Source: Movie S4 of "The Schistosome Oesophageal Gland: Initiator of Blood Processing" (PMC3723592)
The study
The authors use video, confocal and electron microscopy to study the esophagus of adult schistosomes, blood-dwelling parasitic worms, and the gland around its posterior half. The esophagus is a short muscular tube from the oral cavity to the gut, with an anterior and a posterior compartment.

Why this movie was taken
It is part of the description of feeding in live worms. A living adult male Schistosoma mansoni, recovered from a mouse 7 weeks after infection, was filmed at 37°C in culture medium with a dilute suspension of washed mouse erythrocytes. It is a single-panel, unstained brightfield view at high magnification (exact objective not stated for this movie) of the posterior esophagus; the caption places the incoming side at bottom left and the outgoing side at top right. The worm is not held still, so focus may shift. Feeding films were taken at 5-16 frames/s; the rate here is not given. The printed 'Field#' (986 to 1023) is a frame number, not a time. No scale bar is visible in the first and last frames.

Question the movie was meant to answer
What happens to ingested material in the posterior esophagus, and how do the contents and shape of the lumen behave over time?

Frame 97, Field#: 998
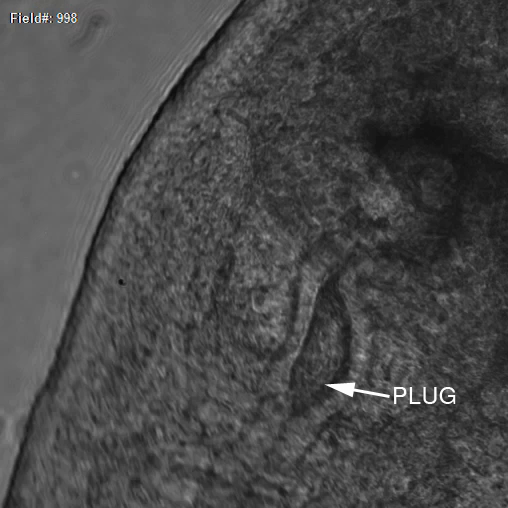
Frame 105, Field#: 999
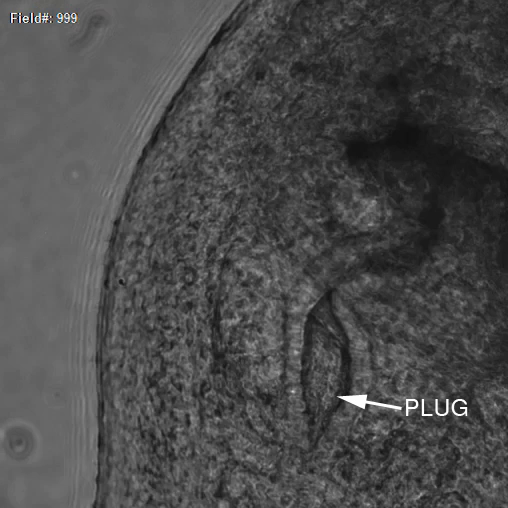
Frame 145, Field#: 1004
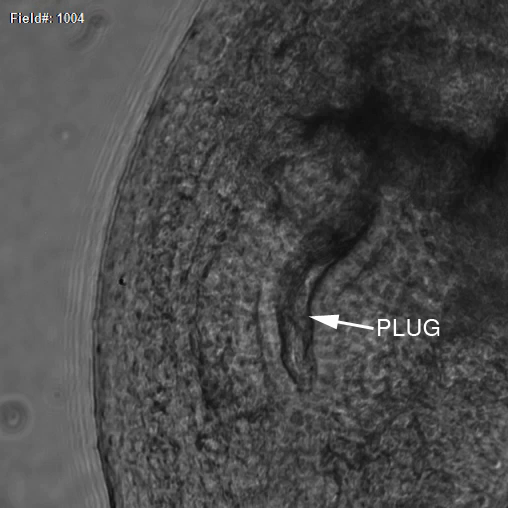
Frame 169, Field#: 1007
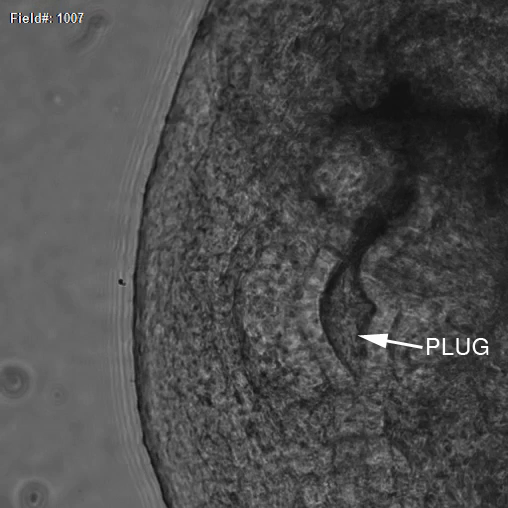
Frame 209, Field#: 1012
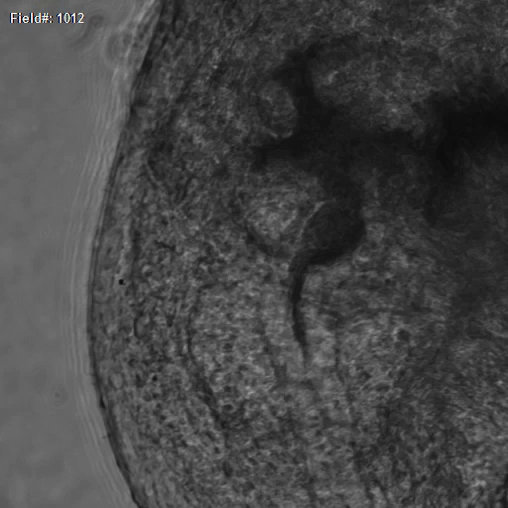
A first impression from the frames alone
Chamber re-expands while its incoming end looks closed. Between Field# 1004 and 1007 the slim chamber becomes broader and bulging and its contents darken slightly. The incoming end tapers to a point and no bolus is visible upstream, while a dark connection to the gut persists. If the real volume rose, fluid had to come from somewhere, and the gut side is the open route. That would be local reflux, bringing gut contents onto the plug before its clearance. This is inference: a change in cross-section or focal plane could also widen the outline.

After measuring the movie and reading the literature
Worm's throat chamber widens as it shortens
In one feeding blood fluke, once on film, the rear chamber of the food tube became shorter and fatter for a few frames before it emptied into the gut, but the pictures do not show gut contents flowing back into it.

What cannot be tested comes first: true volume, rotation of the worm and the source of any fluid. The movie has one focal plane and no tracer, and it shows 1 event in 1 worm over 4 distinct images.

The rear part of a schistosome's esophagus holds a plug of trapped white blood cells, and swallowed blood flows around it to the gut. The first reader saw that the slim chamber grows broad again although its mouth-side end looks shut, and suggested that gut contents might be washing back.

The widening is real. Tracing gives a maximum width of 35, 38, 50 and 53 pixels for Fields 1004-1007; an automatic rim-to-rim measure gives 28, 33, 43 and 50. The mouth-side end is tapered, with no visible blood behind it.

The chamber also shortens, from 139 to 123 pixels, and its projected area rises only about 10%, close to tracing error. The gland around it had been stretched lengthwise and recoils by about 10% over 1003-1007. A shorter, fatter outline is what recoil and wall relaxation would give, and the muscle mesh in Fig 1B could do this. Yet the gland widens only about 3%, so something more is needed. The lumen is elliptical (Fig S3B), so a small turn could supply much of it; that is inference.

The reflux reading does poorly but is not dead. Against it, the gut-side bulb does not shrink, total absorbance near the neck is nearly flat at 2203, 2086, 2154 and 2464, and mean darkness rises most later, while the chamber empties. For it, the core next to the neck darkens, darkness gathers 40-60 pixels upstream, and the summed absorbance of traced chamber and bulb rises. A narrowing neck explains the first of these, because width-integrated darkness there does not rise. The closed end stays put relative to the gland during the widening and moves toward the gut only after 1007, in 3 of 3 steps, when forward emptying begins.

The paper describes bulge expansion as blood arrives, peristalsis, and vomiting as a thin line without reverse peristalsis, but not this late widening. A 2014 review repeats that account, and my searches found no report of local reflux. Two other feeding movies are too low in power to test it.

My judgement: a modest detail of esophageal motility, seen once. Reflux onto the plug stays a guess at about one in eight; a gut tracer with rapid three-dimensional imaging would settle it.

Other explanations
Reflux from the gut side, about 12%. For: an open dark connection to the bulb; a real rise in width; chamber-plus-bulb optical density rises (3763 to 4653, 1004-1007); core darkness in the first 20 px upstream of the neck rises from 0.48 and 0.41 to 0.70 and 0.76; width-integrated darkness at 40-60 px rises from 18.7 to 32.7. Against: in the first 20 px the width-integrated darkness does not rise (27.9, 24.4, 20.8, 26.1), so the darker core there fits a narrowing neck; the 60-100 px bins do not rise in order; the bulb does not shrink (2177, 2125, 2722, 2242 px²; integrated optical density 2113 to 2371). Clear fluid could still return unseen.

Redistribution inside the esophagus, about 10%. For: the neck narrows at 1007 as darkness and width gather at 40-60 px. Against: my traces include the neck, so it would not alone raise total area. It may act together with the leading explanation.

Inflow past an end that is not sealed, or gland secretion, about 5%. For: nothing direct; clear fluid is invisible in brightfield. Against: no bolus upstream.

Focus or plane change alone, about 3%. For: block matches drop at 1003-1004 and 1006-1007 (168 and 143 matched), and the caption says the plug goes in and out of focus. Against: the 1005-1006 step widens the lumen with 336 blocks still matched, and tissue sharpness is steady (4.2-5.5).

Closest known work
Nearest: PMC3723592 (source, opened): same movie; reports posterior bulge expansion, peristalsis and vomiting without reverse peristalsis. Left as new: only the description of one late shortening-and-widening of the chamber.
PMC4133383, Schistosome Feeding and Regurgitation (opened): reviews peristaltic transit and regurgitation as a thin line through a relaxed esophagus; no local backflow onto the plug in the passages found.
PMC4269844 (opened): anterior esophagus; restates two-step transit; no reflux in the passages found.
PMC4498593 (opened): macaque self-cure; motility terms hit only Methods and references.
PMC12998952 (opened): MEG-8.2; release by regurgitation, not lumen mechanics.
PMC5825161: seen in search only.

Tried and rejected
Darkening as inflow: not supported, because mean darkness rises most while the chamber shrinks and total absorbance near the neck is nearly flat. Bulb-to-chamber transfer: no matching loss from the bulb. Dark front moving upstream in straightened strips: not seen as an ordered advance, although the bin next to the neck and the 40-60 px bin do darken; the same strips detect the later darkening at 1008-1010. Forward advance of the closed tip as the cause of the widening: rejected, since it starts only after 1007. Raw block correlation as a tissue-match test: rejected, an unrelated pair also scores 0.42; matched-block counts were used. Repeat in S2/S3: resolution too low.

